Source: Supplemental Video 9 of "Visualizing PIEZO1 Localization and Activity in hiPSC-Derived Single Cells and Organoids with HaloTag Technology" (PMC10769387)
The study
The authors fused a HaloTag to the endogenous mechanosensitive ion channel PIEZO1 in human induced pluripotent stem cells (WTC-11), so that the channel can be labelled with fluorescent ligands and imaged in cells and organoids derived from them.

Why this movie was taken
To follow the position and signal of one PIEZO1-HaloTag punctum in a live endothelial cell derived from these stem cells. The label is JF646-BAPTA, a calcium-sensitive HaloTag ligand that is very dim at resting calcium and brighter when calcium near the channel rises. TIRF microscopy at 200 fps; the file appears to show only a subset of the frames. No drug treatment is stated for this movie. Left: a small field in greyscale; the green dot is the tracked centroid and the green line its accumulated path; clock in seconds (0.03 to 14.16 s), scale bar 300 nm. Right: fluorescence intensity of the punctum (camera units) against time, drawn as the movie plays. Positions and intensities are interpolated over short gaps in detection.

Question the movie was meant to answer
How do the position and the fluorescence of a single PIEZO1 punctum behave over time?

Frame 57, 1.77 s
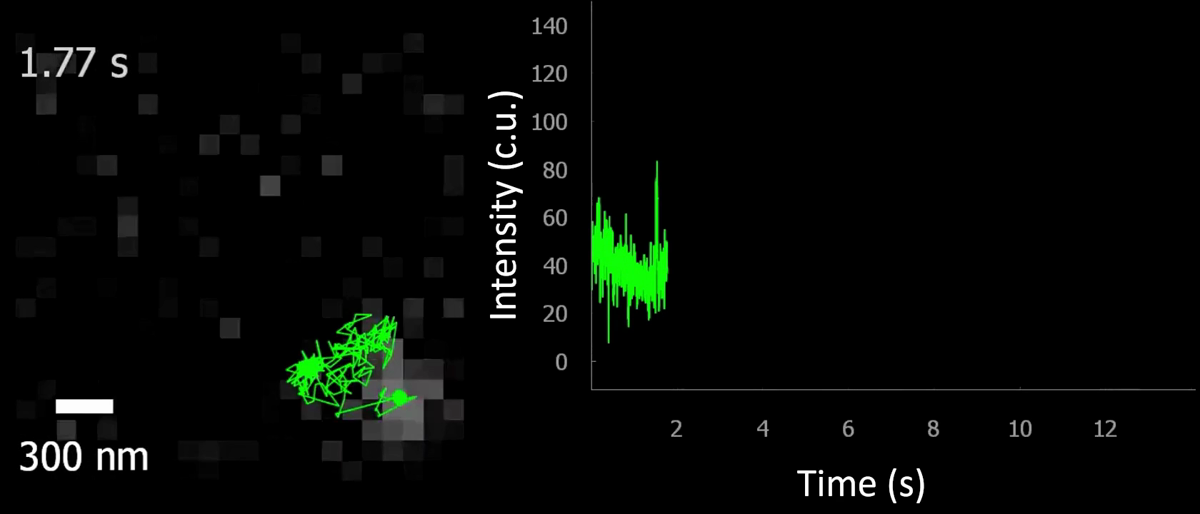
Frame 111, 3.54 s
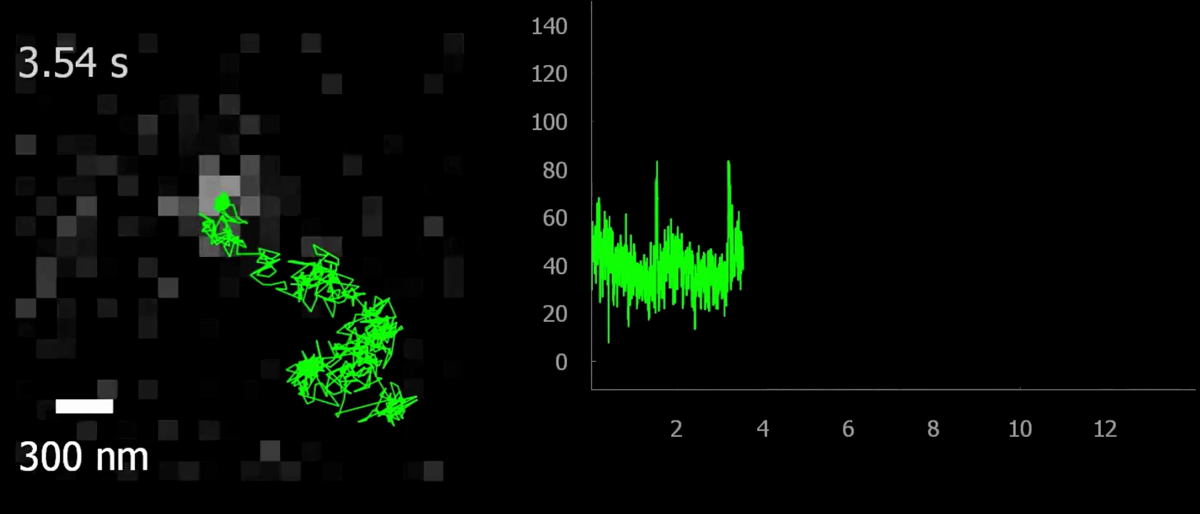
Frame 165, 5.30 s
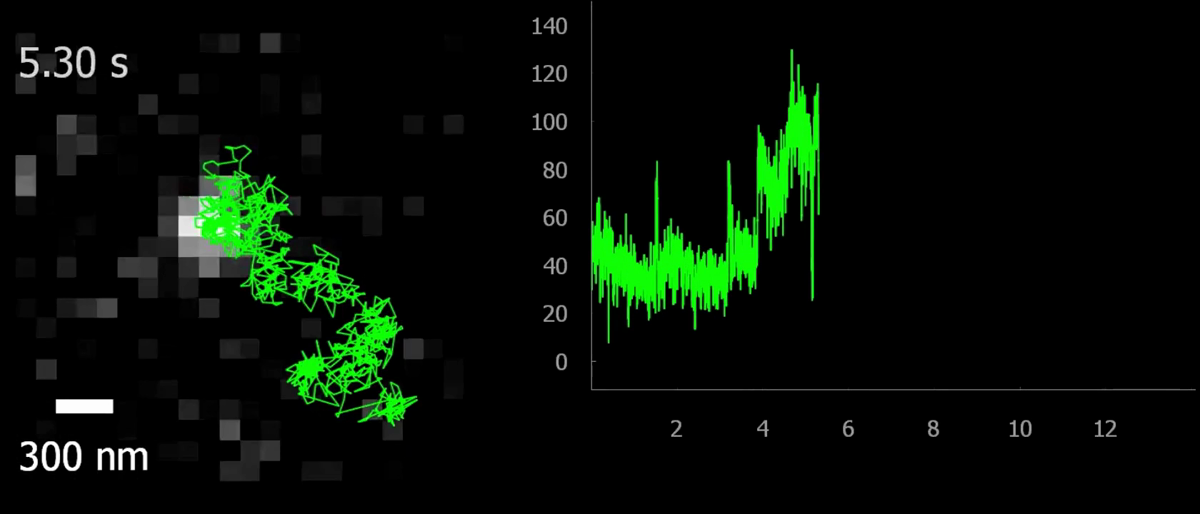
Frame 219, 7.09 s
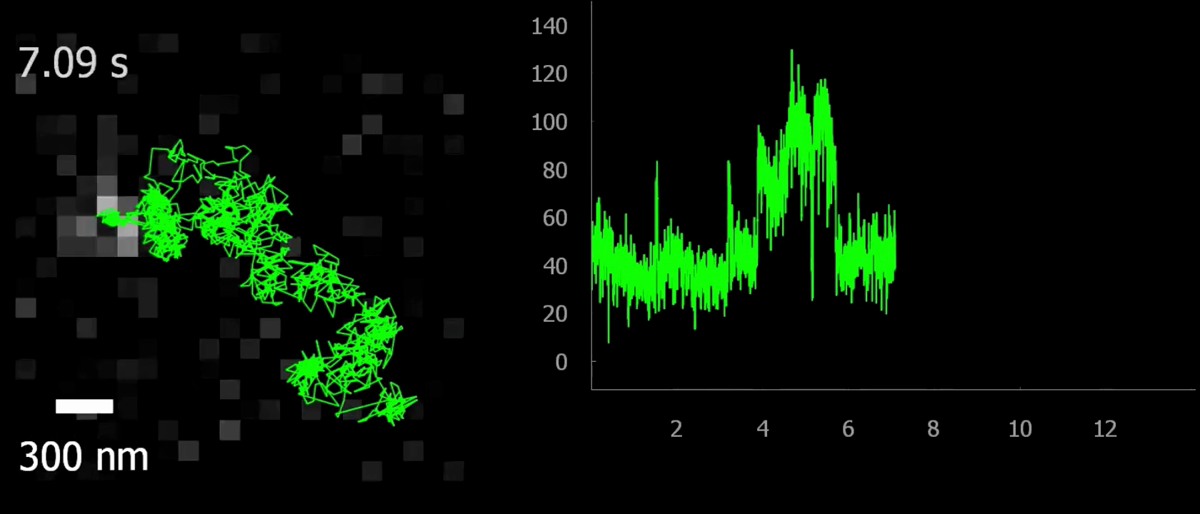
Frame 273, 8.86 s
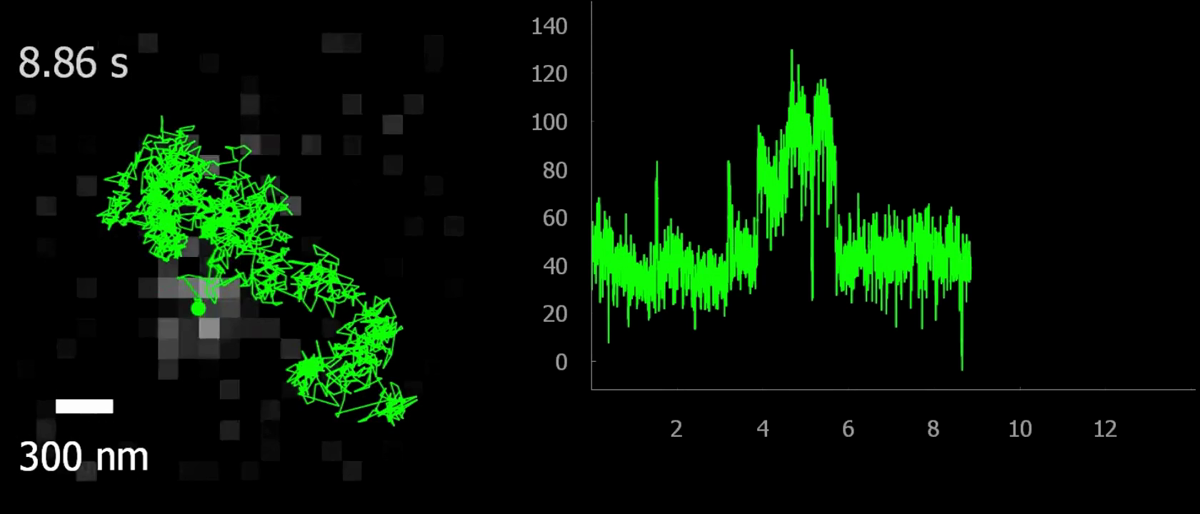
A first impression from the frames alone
A second slow or trapped spell begins at almost the moment the bright state ends. The channel enters a patch about 0.2 x 0.35 µm by about 5.63 s, still bright. The signal drops about 0.1 s later, and the channel stays in the patch until about 6.5 s. The notes call this compatible with chance. My rough estimate disagrees: a particle diffusing at 0.07 µm²/s would spread about 0.5 µm in 0.8 s, and the chance of staying inside such a box in one chosen window is well below 1 in 1000, even before localization error, which makes the true area smaller. Choosing the slow spell after seeing it weakens this, but it may be a real slow state. Possible causes are capture by a binding partner or the cytoskeleton that also favours pore closure, membrane of different tension or curvature, or coincidence with a dye going dark. A single event cannot show coupling.

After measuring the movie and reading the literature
Brief compact spell around a brightness drop
In one track, a moving PIEZO1 spot stayed within a patch about a quarter of a micrometre wide for just over a second while its brightness halved, but the stay began 0.3 s before the drop, and a stretch that compact turns up somewhere in about one in ten to two in five simulated free tracks.

What cannot be tested comes first: whether a PIEZO1 channel slows as its calcium signal falls needs many mobile tracks with an intensity readout, and these movies contain one track and one such event. The only substitute, the coarser media-7, gave no support: narrower motion followed 5 of 13 sharp drops. That test is small.

In the one track, I recovered the position of the punctum in every frame, with 6-9 nm extraction error on synthetic tracks, and read intensity from the plotted curve. The compact spell is there. From about 5.4 to 6.57 s the punctum stays in a patch of roughly 0.25 x 0.3 µm, the tightest stretch after the first second. Brightness falls from about 80-85 to 43 camera units near 5.73 s. But the punctum entered the patch about 0.3 s before that, still bright, so the spell straddles the drop.

It was probably not held still, though this is not settled. Steps over 33 ms are not significantly smaller than elsewhere, and displacement then stops growing, as in a small enclosure. The painted area fits a simulated 0.19 µm corral better than a fixed molecule. On the other side, a slow-diffusion model fits almost as well, and a nearly fixed molecule with 45-47 nm error comes close. At the same brightness in the first second the spread was only about 28 nm, so I think that less likely.

Is it beyond chance? In simulated free tracks a spell as compact appears somewhere in about 8-41%, depending on diffusion and error; near the drop, in about 0.4-2.4%. The second figure is suggestive, but the pairing was chosen after looking. In the same track, release from the immobile first second brings no brightness step, and a fixed-site punctum in another movie steps between similar levels.

The paper plots this track in Fig. 3J and says only that mobile puncta can be active. Mobile, immobile and within-track heterogeneous PIEZO1 motion is already reported (PMC12820997); arrest with lower permeability is known for the TOM complex (PMC9114391). What remains new is one unreplicated overlap.

I conclude that this is a transient confinement or chance compact stretch overlapping a fall in fluorescence whose cause (gating, a second channel, or dye loss) cannot be told. Coupling is unproven and, on this evidence, unlikely.

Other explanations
1. Capture by a partner or the cytoskeleton that favours pore closure (about 5%). For: near-drop p about 0.004-0.024; step anticorrelation like the immobile first second. Against: static model rejected at 28 nm error, though not if error were about 45 nm; entry 0.3 s before the final fall; later revisits lasted 0.26 s or less.
2. Membrane of different tension, curvature or height (about 10%). For: the slide from about 95 to 80 c.u. is gradual and follows entry; TIRF turns height into brightness. Against: the final fall takes about 0.05 s. No membrane or height marker, so untested.
3. Dye loss, or loss of a second channel, as the cause of the drop (30-40%; concerns the drop, not the motion). For: the trace returns to about 40 c.u., not zero. It cannot be told from gating here.
4. Localization or interpolation artefact making the whole spell (about 3%). Against: extraction error 6-9 nm; the camera spot itself stays there. I could not tell which points were interpolated over gaps.
5. Worse localization after the dimming, so that a nearly held channel looks like a roaming one. For: 47 nm fitted error. Against: about 28 nm spread at the same brightness in the first second. Disfavoured, not excluded.

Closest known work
Nearest: PMC12820997 (opened by keyword). PIEZO1-tdTomato tracking: mobile and immobile classes, subdiffusive mobile class, heterogeneous behaviour across and within trajectories; Yoda1 raises and GsMTx-4 lowers the mobile fraction. Same: heterogeneous PIEZO1 motion and a population link in which active means more mobile. Differs: no activity readout per channel.
PMC9114391 (opened by keyword): TOM complex stop-and-go motion read optically with calcium flux; arrest coincides with lower permeability and stop positions are revisited. Same: the pattern the first reader proposed. Differs: another protein, artificial bilayer on agarose, 64 traces, true arrest.
PMC12217361 (opened by keyword): published version of the source, same panel.
PMC6685976 (opening only): PIEZO1 diffuses readily while its flickers are localized.
PMC10170156 (opening only): EGFR transient confinement.
Left as new: only one unreplicated overlap of a compact spell with an intensity drop.

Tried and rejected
Dot detector without temporal linking jumped between places; replaced by Viterbi tracking. Early scale of 3.75 nm per pixel was wrong; 5.26 was used for all reported results. One likelihood scan gave no output and was rerun. The first reader's 'well below 1 in 1000' is 0.00075-0.002 for one fixed window at D 0.07, and 0.005 at D 0.05, so it does not hold after a search. D was estimated from this same track with the patch removed, which biases it upward and makes the spell look rarer. Not run: a model comparison on the patch with localization error left free, a full hidden-state analysis, and a change-point test of all intensity events. The media-7 mobile threshold (0.10 µm) is close to the noise, and some drops may be linking errors.

